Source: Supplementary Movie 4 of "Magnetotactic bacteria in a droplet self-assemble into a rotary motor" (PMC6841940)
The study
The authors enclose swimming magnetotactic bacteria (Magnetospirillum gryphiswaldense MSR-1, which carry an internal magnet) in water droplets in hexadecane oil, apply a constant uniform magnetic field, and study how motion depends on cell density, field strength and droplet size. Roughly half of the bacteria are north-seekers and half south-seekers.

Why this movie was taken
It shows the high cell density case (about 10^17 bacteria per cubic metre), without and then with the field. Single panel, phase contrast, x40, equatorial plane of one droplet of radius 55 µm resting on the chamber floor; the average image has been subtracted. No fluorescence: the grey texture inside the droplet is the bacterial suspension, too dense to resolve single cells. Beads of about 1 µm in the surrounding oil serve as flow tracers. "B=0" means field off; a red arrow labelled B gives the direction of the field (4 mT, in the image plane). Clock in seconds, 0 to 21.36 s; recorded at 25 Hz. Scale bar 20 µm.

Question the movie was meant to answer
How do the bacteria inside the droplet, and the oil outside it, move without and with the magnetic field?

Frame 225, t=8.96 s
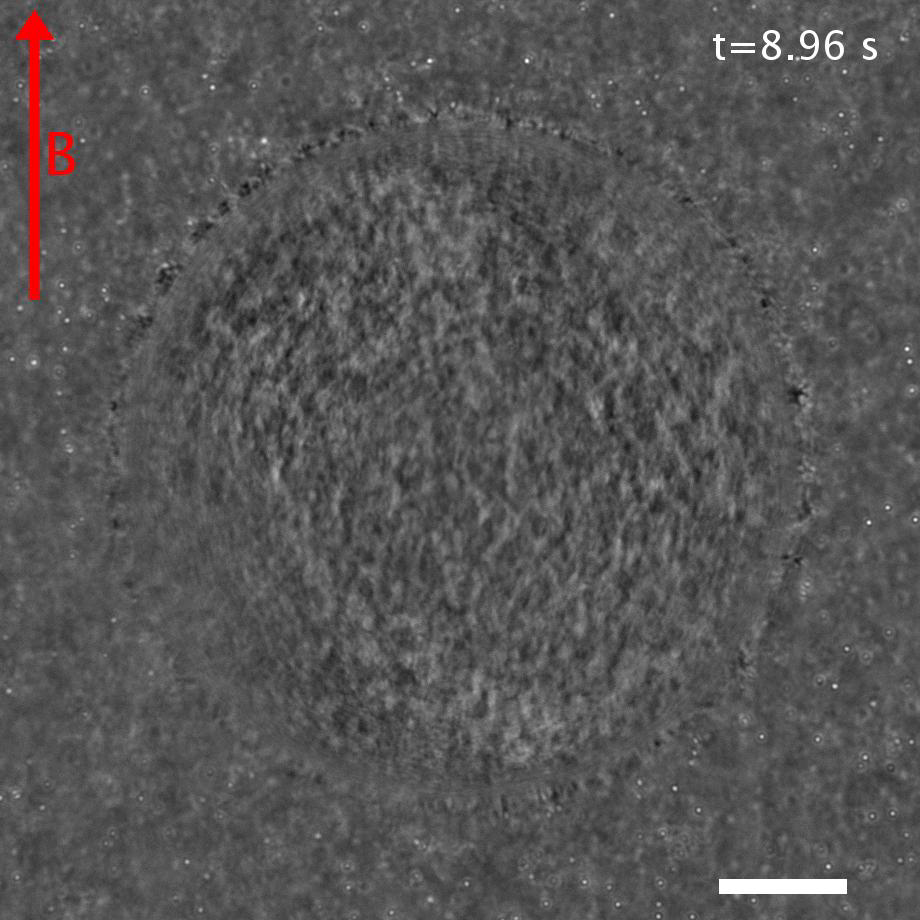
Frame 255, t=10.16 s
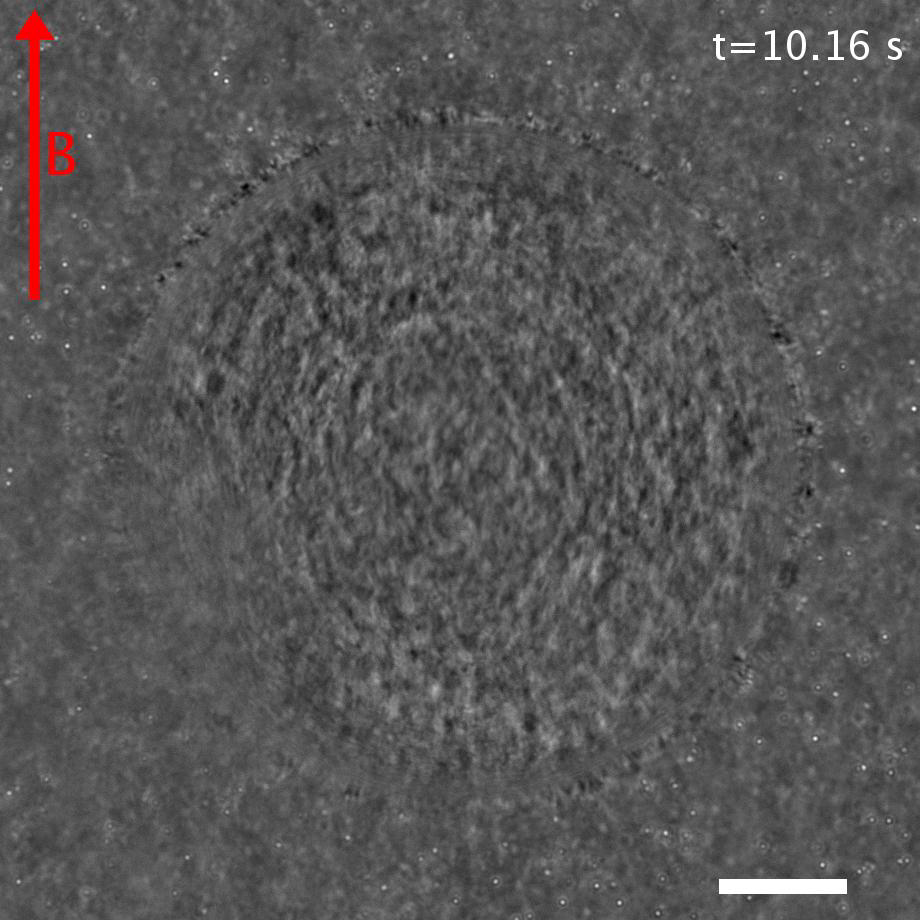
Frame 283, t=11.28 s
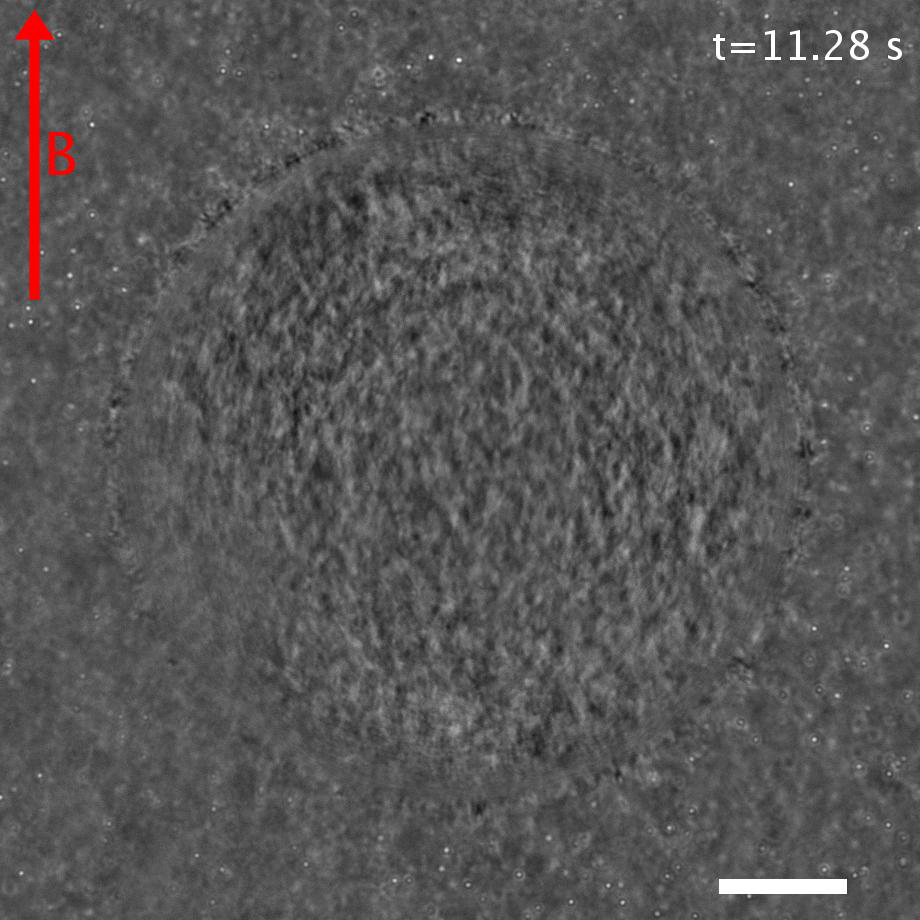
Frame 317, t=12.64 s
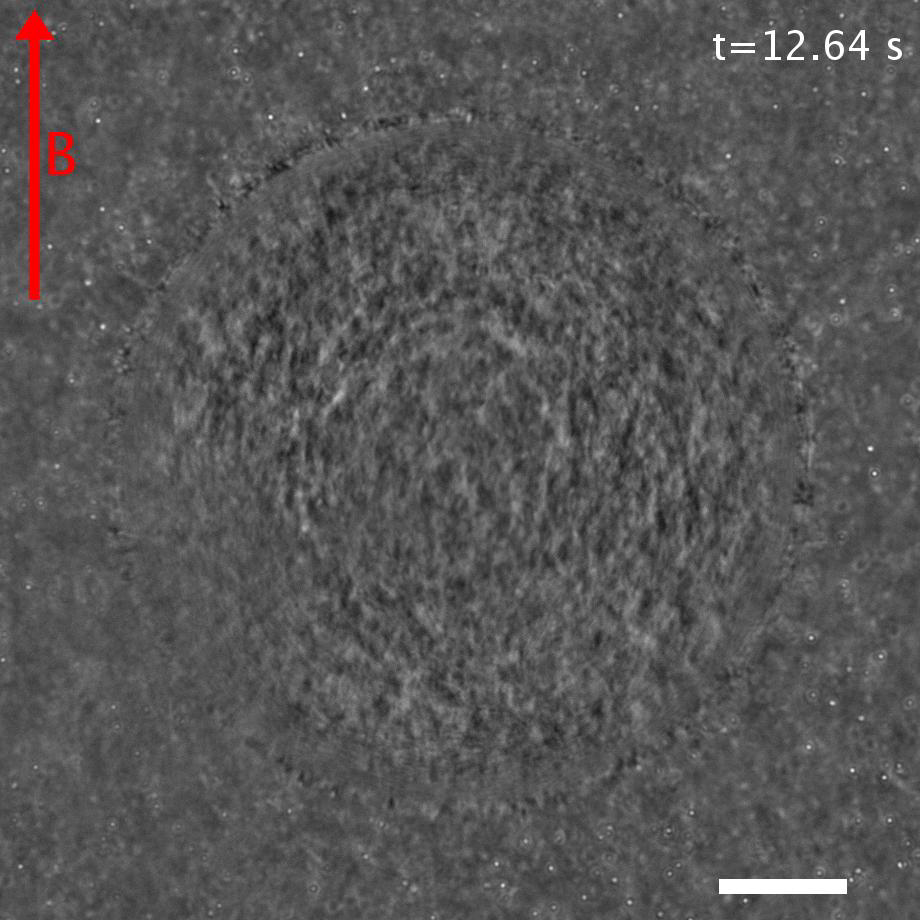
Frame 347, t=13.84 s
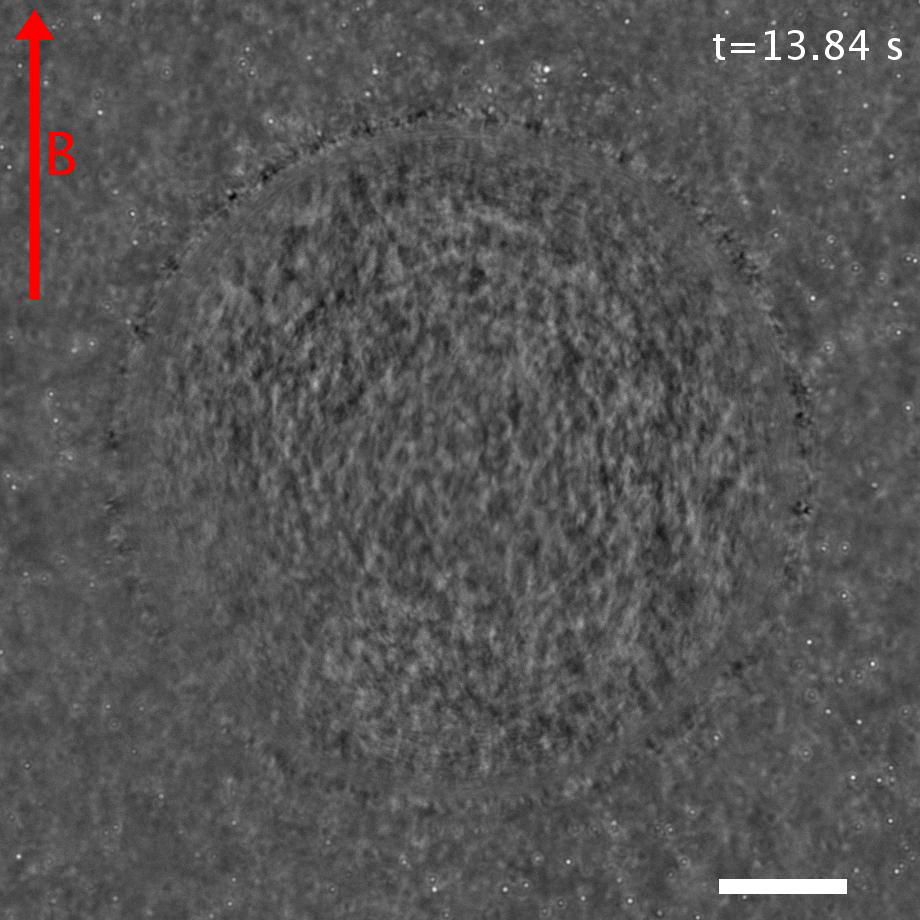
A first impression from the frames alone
The rotor fades to half speed and recovers under a constant field. Frame measurements in the notes give a clockwise core drift of nearly 9 µm/s at about 9 s, about 5 at 15.7 s, 4 at 17.3 s and 8 at 21.4 s, while the displayed field does not change. Swimming speed, cell number and field should be nearly constant over 12 s, and oil at this scale has no useful inertia, so the dip implies that the collective drive itself was reorganised. Recovery argues against steady oxygen loss or cell damage. Inference: slow exchange of seekers between wall positions could give a relaxation oscillation or noisy switching. One dip cannot separate these.

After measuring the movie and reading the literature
Bacterial rotor halves its speed, then recovers
In one droplet packed with magnetic bacteria, spinning under a field labelled constant, the rotation slowed to about half speed and sped up again within about 12 seconds; why is not known.

Magnetotactic bacteria packed in a droplet turn collectively in a magnetic field and drag the surrounding oil round. The first reader saw the core fade to half speed and recover. In this one droplet it did. The cause could not be tested: there is no coil record, single cells are invisible, and 21 s cannot show a period.

The bacterial texture 23-33 µm from the centre is still with the field off. It climbs to 9.6 µm/s at 8.7 s, dips to 6.9 at 10.6 s, returns to 8.35, falls to 4.8 at 16 s and is back to 8.7 at 20 s. Ordinary PIV agrees: 0.32, 0.15, then 0.29 rad/s. Injected rotations are recovered and time reversal flips the sign. Fine contrast is steady.

The slowing is not confined to motion along the field. Flow across it at the north and south sides falls too, as do the sheared layer, the interface band and the oil. The oil, however, begins to slow near 6 s, while the core is still speeding up. In the reversal movie oil and core part more strongly, in a band I did not validate. So oil cannot prove one shared change of torque.

Cells stay aligned throughout. That excludes complete field loss, not a partial fall in coil current, because alignment probably saturates (inference) while speed still depends on field (Fig. 3a).

The best explanation, about even odds, is an irregular fluctuation of the internal drive. The vortex centre shifts during the dip and wall brightness rearranges, but the oil's brightness drifts as well. Exchange between north- and south-seekers remains a guess.

Counts speak against a general effect: 1 of 12 droplets halves and recovers clearly. One small slow droplet nearly stops and partly recovers, another swings moderately, and eight of ten at low magnification are steady for 15 s. The reversal droplet's core is steady before reversal. A plane above the main droplet dips once by half; a plane below barely does.

The paper calls this rotation 'steady and uniform' and averages over about 14 s. Its one speed-against-time plot, Fig. 5b, is another run: roughly flat, then weakening after reversal, which the authors call an overshoot. Figs 1 and 4 were not opened. Modulations and reversals of confined swimmer vortices are known in bacteria and sperm. What is left as new is one unreported event of a known kind, a caution about the word 'steady'. A minutes-long recording with logged coil current would decide.

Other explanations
1. Partial drop of coil field, about 20%. For: Fig. 3a shows speed rising with B; alignment probably saturates at a few mT, so unchanged alignment excludes field loss only. Against: constant label; no dip common to the 10 Movie 1 droplets, but that is another recording and some pairs correlate at 0.6-0.7. Untestable here.
2. Focus or height change of the droplet, about 12%. For: planes above and below turn at about 2 µm/s, though measured at smaller radii; mean brightness drifts about 4%, in oil too. Against: fine contrast unchanged; radial profile keeps its shape.
3. Relaxation oscillation or Hopf-type modulation, about 10-15%. For: two dips, 10.6 and 16 s. Against: unequal, too short a record.
4. Oxygen loss or cell damage, under 3%: recovery within 4 s.
5. Measurement or splice artefact, under 2%: two methods and injected controls agree.

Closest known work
Nearest opened: PMC6841940 (source): same rotor; Fig. 5b shows weakening after reversal; Movie 4 called steady. New: halving with recovery in Movie 4 itself, without a reversal.
PMC11929451 (opened, passages): bacteria in wells; stable vortices give way with radius to periodic reversals and pulsations; cites small-amplitude modulation without reversal in active nematics and strong noise in small wells. Same: time-varying confined vortex. Differs: no magnetic torque, full reversals.
PMC5095218 (opened, passages): semen vortex in a ring with temporal fluctuations, a 3 s secondary oscillation and damped oscillations. Same: speed modulation without external change. Differs: sperm, annulus, no field.
PMC7419309 (search abstract only, a check, not opened): magnetotactic bacteria form plumes and convection under a field.
Left as new: one fluctuation event in a magnetic droplet rotor.

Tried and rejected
Edge and oil speeds locked to whole-pixel steps, replaced by a Fourier-lag version. Single-radius lag-6 correlations too noisy. Texture tilt against B as a gauge: r = 0.5 with speed, but near zero in the recovered phase too. Decorrelation at lags 3 and 4 gives r = -0.08 and -0.29, so the swimming proxy is only roughly flat. South-sector oil speeds of -5 to -7.5 µm/s look like false peaks, so no claim on polar counterflow. Cartesian PIV of other movies returned nothing, replaced by polar correlation. Movie 6 oil is roughly flat (0.5-0.7 µm/s) and does not show its small core dip. Movie 1 radii follow the dark halo and are overestimates; x10 speeds are attenuated and used only relatively.

